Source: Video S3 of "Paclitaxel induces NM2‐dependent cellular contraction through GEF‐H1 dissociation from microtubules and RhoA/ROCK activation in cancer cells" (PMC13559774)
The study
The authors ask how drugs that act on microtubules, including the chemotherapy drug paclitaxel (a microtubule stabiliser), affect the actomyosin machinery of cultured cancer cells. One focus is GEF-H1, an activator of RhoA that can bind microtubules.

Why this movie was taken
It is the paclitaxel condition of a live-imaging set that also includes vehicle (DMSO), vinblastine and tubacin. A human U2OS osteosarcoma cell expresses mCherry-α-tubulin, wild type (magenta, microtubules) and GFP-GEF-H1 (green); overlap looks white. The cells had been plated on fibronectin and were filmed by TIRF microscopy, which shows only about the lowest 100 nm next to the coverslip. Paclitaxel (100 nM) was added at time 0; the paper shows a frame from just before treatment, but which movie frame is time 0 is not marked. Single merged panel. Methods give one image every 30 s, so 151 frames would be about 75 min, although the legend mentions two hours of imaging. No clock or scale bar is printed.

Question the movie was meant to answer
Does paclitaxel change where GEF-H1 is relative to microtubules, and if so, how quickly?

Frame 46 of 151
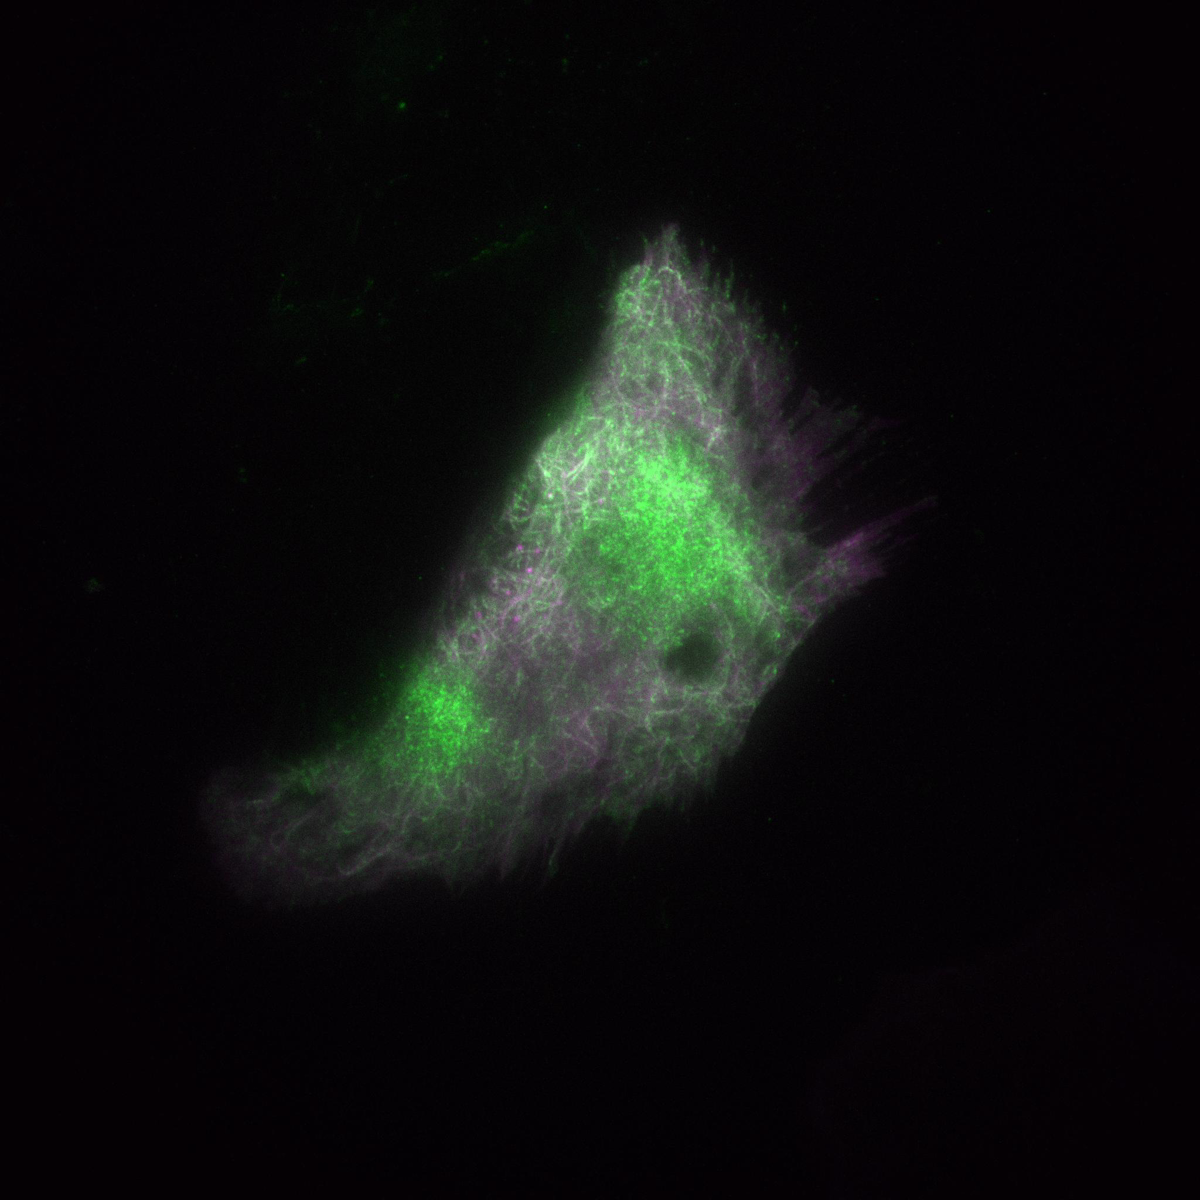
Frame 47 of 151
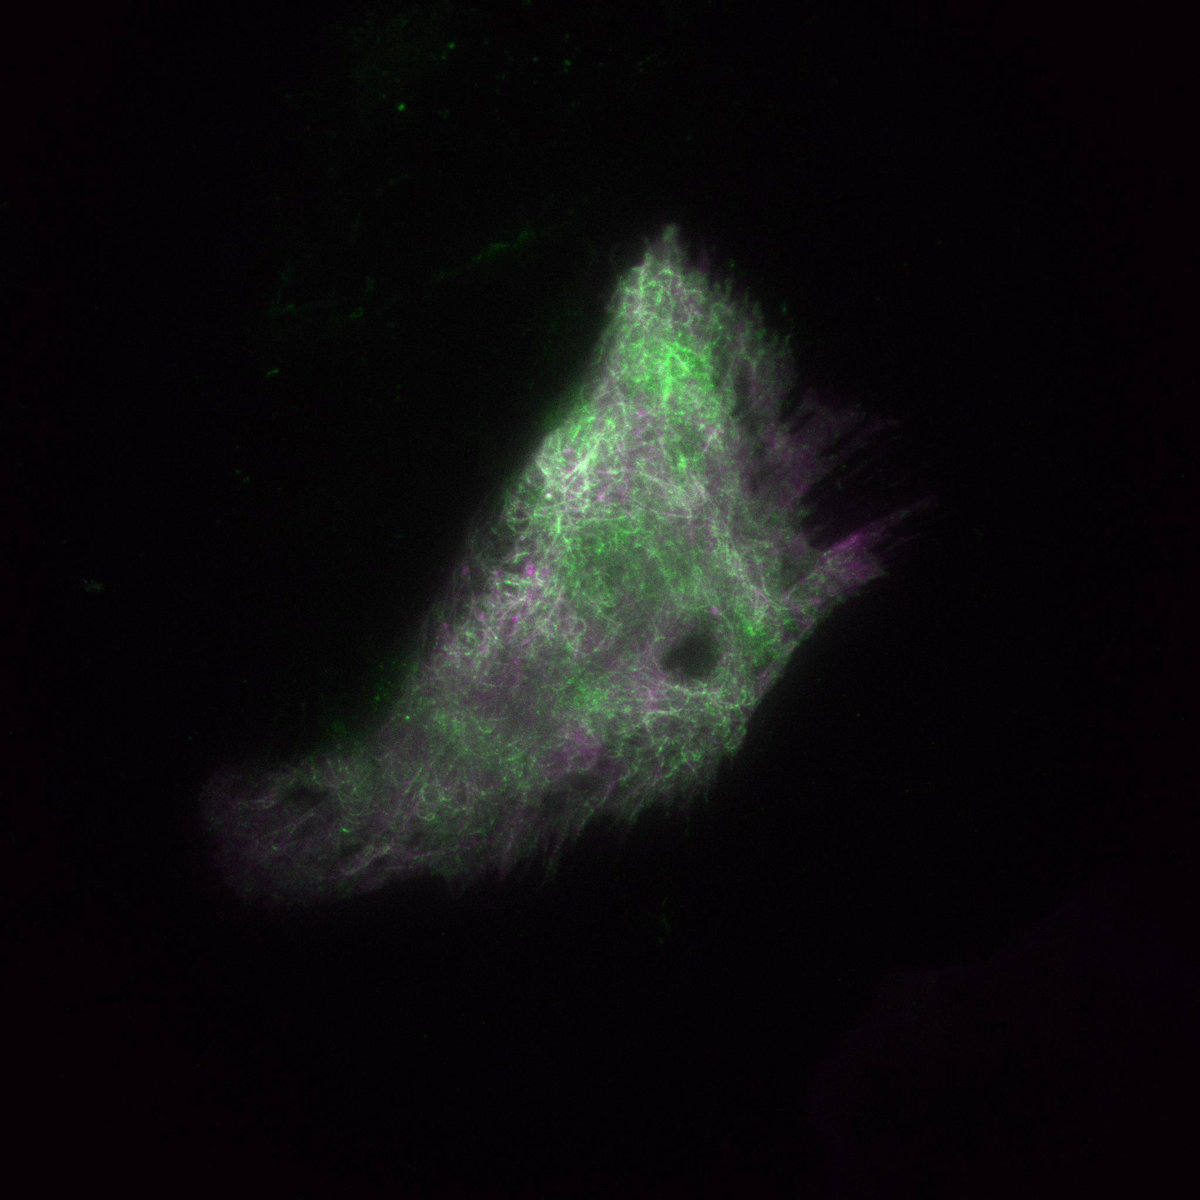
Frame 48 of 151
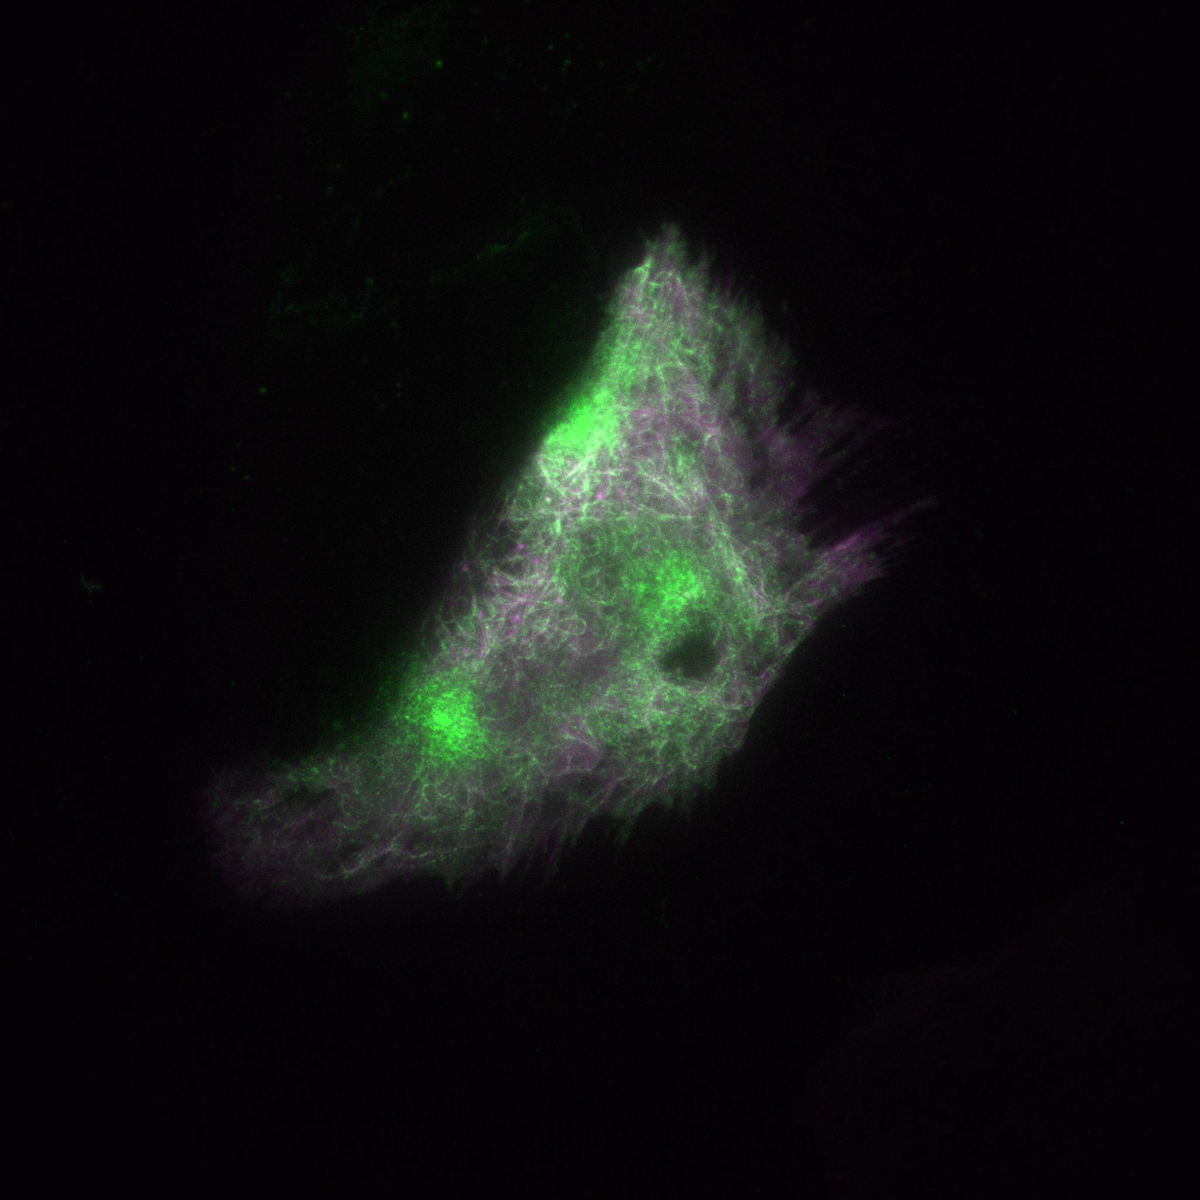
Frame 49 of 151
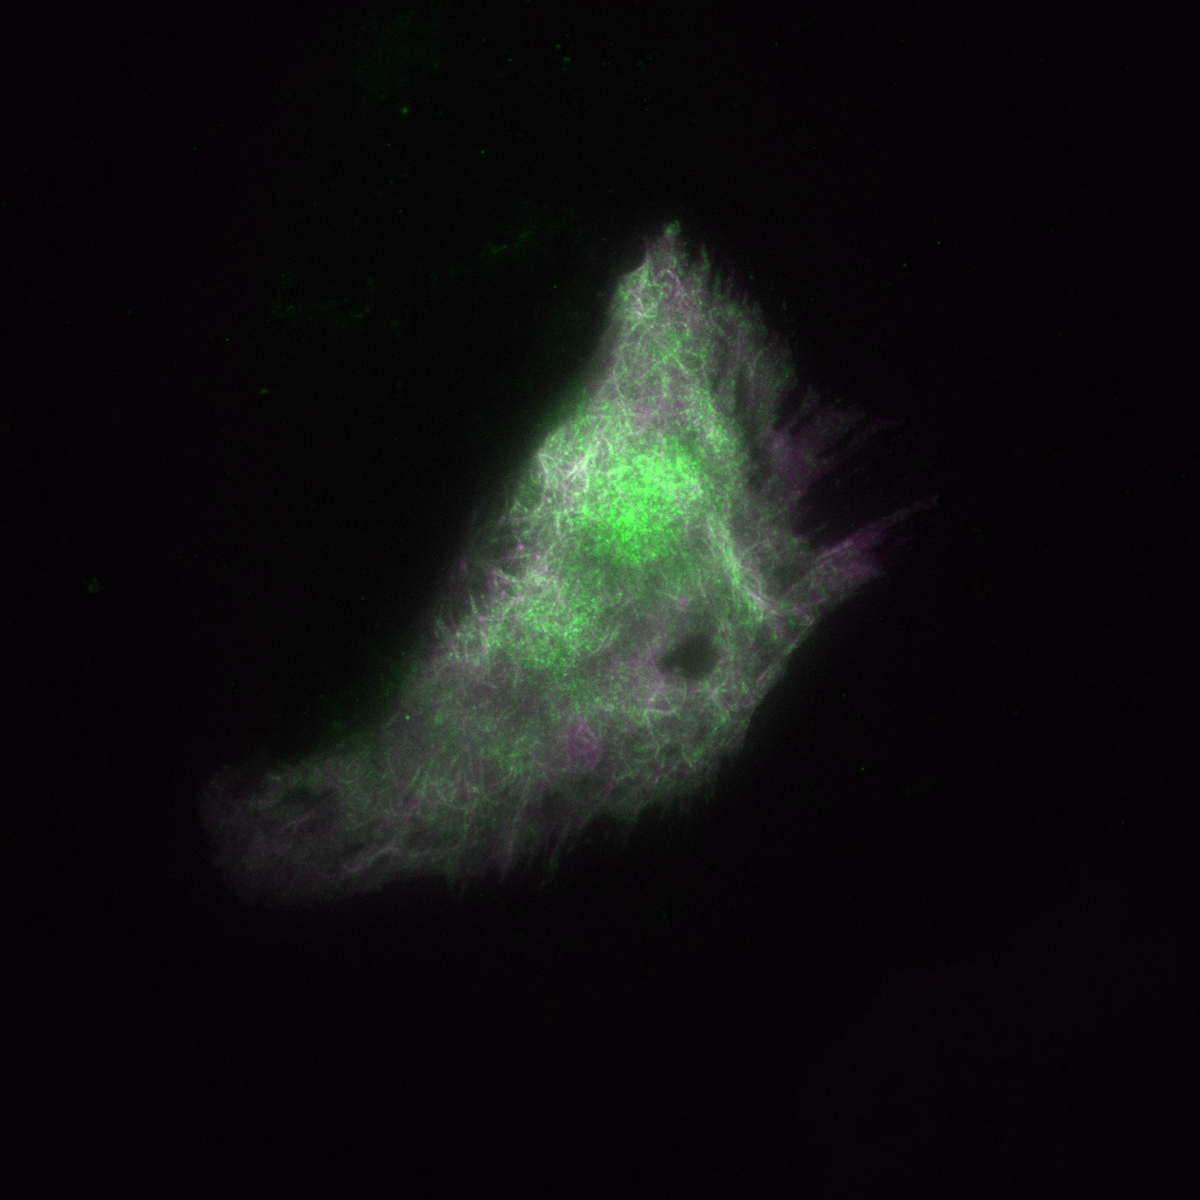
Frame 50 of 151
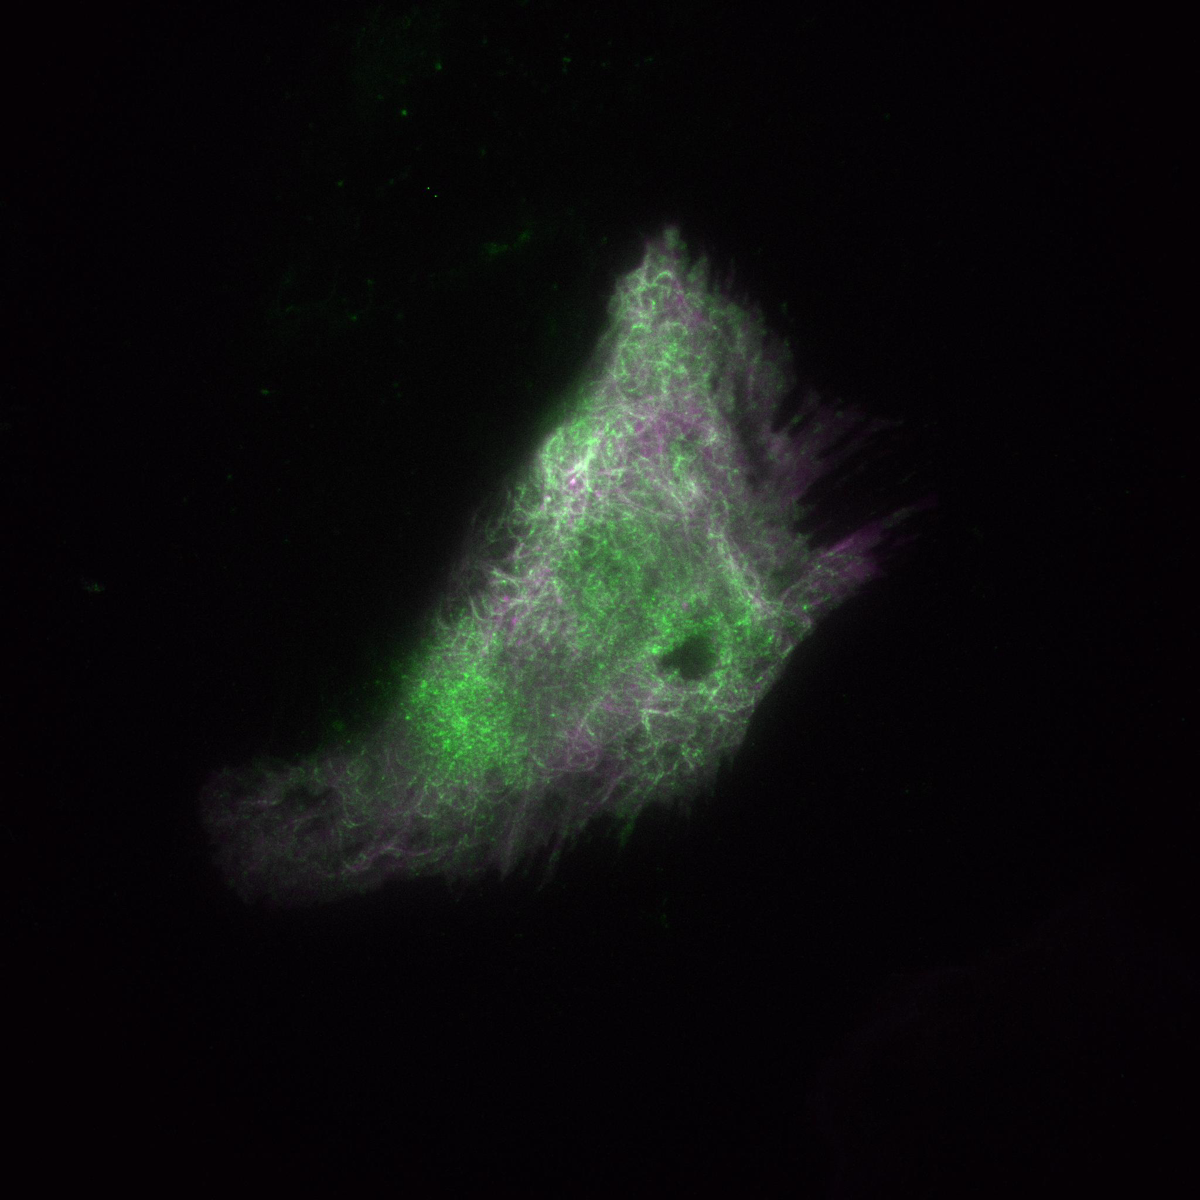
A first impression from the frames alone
Recruitment passes between neighbouring cortical sites, as travelling or refractory waves would. Frames: the margin, void side and tail base fire at 48, and the cortex between them fires at 49 as they switch off. The margin fires at 52, then centre and narrow end at 53. The notes also record the narrow end following the centre by one frame in several later pairs, and opposite regions alternating at 73-76. Inference: just-fired cortex is briefly inhibited and activity moves into recovered neighbours. Competition for a shared GEF-H1 pool or independent oscillators would look similar at 30 s sampling.

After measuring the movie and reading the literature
GEF-H1 flashes hop to neighbouring cortex after paclitaxel
In one paclitaxel-treated cell, bright patches of the Rho activator GEF-H1 flash at the cell's underside; a spot that has just flashed is silent in the next frame (30 seconds later) while a nearby spot lights up more often than chance, as the known pulses and waves of the Rho contraction circuit would do, but the movie is too slow to show anything actually travelling.

Limits first. One image per 30 s cannot show or refute a moving front, no Rho or myosin signal was recorded, and the finding rests on one paclitaxel cell.

GEF-H1 activates RhoA and is held on microtubules. Here it leaves its fibrous pattern and appears as broad patches at the cell base that mostly last one frame. The first reader proposed that they pass between neighbouring sites, as waves or a refractory medium would do.

The frames are as described. At 48 the margin, void side and tail base are bright and the centre is not; at 49 those three are at baseline while the centre and the cortex between are up. A similar exchange occurs at 52-53. Tubulin does not change with the patches, which argues against focus, lamp and TIRF-angle artefacts.

Over frames 38-151 there are 172 events. No next-frame pair lies within 40 px, where shuffling predicts about 19. At 120-160 px there are 65 pairs. Independent sites keeping their own rhythms give about 32 (0 of 500 reach 65), and shuffles matched for silence out to 120 px give 49.6 (0 of 314). So exclusion explains about half of the excess, and the rest suggests coupling. It is uneven: against the matched null, frames 38-75, which hold the named exchanges, are not significant (25 of 116), 76-113 are (1 of 330), and 114-151 are borderline (8 of 168).

The claim of travel is not supported. There is no common direction, no persistence of steps, and the centre-to-narrow-end order is not significant. The tail base tends to refire every second frame, the sampling limit, so a 60 s oscillation and a faster aliased one would look alike.

Of five other movies, only vinblastine, which also frees GEF-H1, pulses comparably. Silence repeats in both windows tested, neighbour excess in one (0 of 99 against 52 of 124). DMSO and tubacin cells do not pulse, and the K40R paclitaxel cell pulses only sparsely and late. Sparse pulses precede the drug label and become about four times more frequent after it; cause by paclitaxel is untested.

The source text reports release into the cytoplasm, not pulses; no figure could be opened. The nearest paper, PMC7710677, shows that freed GEF-H1 drives Rho pulses and propagating waves in U2OS cells through self-recruitment and myosin inhibition. What is left as new is a paclitaxel-treated case.

Verdict: local silence is solid, neighbour coupling is likely, travelling fronts are unproven. Imaging every 1-3 s with a Rho sensor would decide it.

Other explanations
1. Pure local exclusion that pushes events outward (about 25%). For: it explains most of the apparent excess (49.6 of 65) and all of it in frames 38-75 and in vinblastine 161-236. Against: 0 of 314 matched shuffles reach 65 overall; 1 of 330 in frames 76-113; 0 of 99 in vinblastine 241-316.
2. Independent local oscillators (about 10%). For: tail base alternates every second frame; most ROI cross-correlations lie within circular-shift nulls. Against: site-shifted nulls give about 32 pairs, 0 of 500 reach 65. That null keeps each site's rhythm but not cell-wide synchrony.
3. Competition for one GEF-H1 pool (about 10%). For: not directly tested. Against: far sites can fire together (margin-tail r +0.34 at lag 0, with only 3 margin firings), and whole-cell residual alternates between busy and quiet frames (-0.46, +0.34 at lags 1, 2).
4. Focus, TIRF angle, membrane lifting, lamp flicker (<3%): would move tubulin or the whole field; neither happens.
5. Saturation or duplicated frames (<1%): few saturated pixels, no near-zero frame differences among those printed.

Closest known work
Nearest: PMC7710677 (Kamps 2020, opened in passages). U2OS, TIRF; GEF-H1 freed by nocodazole, the C53R mutant or optogenetics gives Rho pulses, then recurring propagating waves; fragments merge or annihilate; myosin inhibits GEF-H1. Same circuit and behaviour. Differs: not paclitaxel, Rho sensor as main readout, mostly faster imaging.
PMC13646499 (2026, opened in passages): GEF-H1 C53R itself forms pulse- and wave-like TIRF patterns in U2OS. Differs: mutant, not drug release.
PMC13751295 (2026, opened in passages): taxanes release GFP-GEF-H1 and activate RhoA in U2OS; passages read describe no pulses or waves.
PMC11966648 (opened in passages): model of the circuit with travelling fronts; myosin lags by 20-40 s.
Graessl 2017 could not be opened; known only through the papers above.
Left as new: seeing this pulsing, with a neighbour excess, in a paclitaxel-treated cell with wild-type GEF-H1.

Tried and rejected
Against the reading:
- Named window alone: neighbour excess not significant against exclusion-matched shuffles (25 of 116); p 0.15 against the 80 px version.
- Vinblastine frames 161-236: no excess beyond exclusion (52 of 124).
- Common direction and step persistence: none beyond shuffle. Vinblastine steps reverse more than shuffle (cosine -0.39 and -0.44), unlike steady forward travel.
- Centre to narrow end: p 0.09. Margin to centre: p 0.00 but only 3 margin firings, 15 pairs tested.
- K40R paclitaxel movie: no comparable pulsing.
- Pre-label frames: 13 events, too few for a hand-off test, no excess seen.
Other: an earlier exclusion-matched null did not reach the observed close-pair counts; replaced by a check, where runs converged. Lag-2 excess at 250-300 px (36 vs 24, p 0.004) is one bin of many, not pursued. Speed in micrometres not given: pixel size unknown.

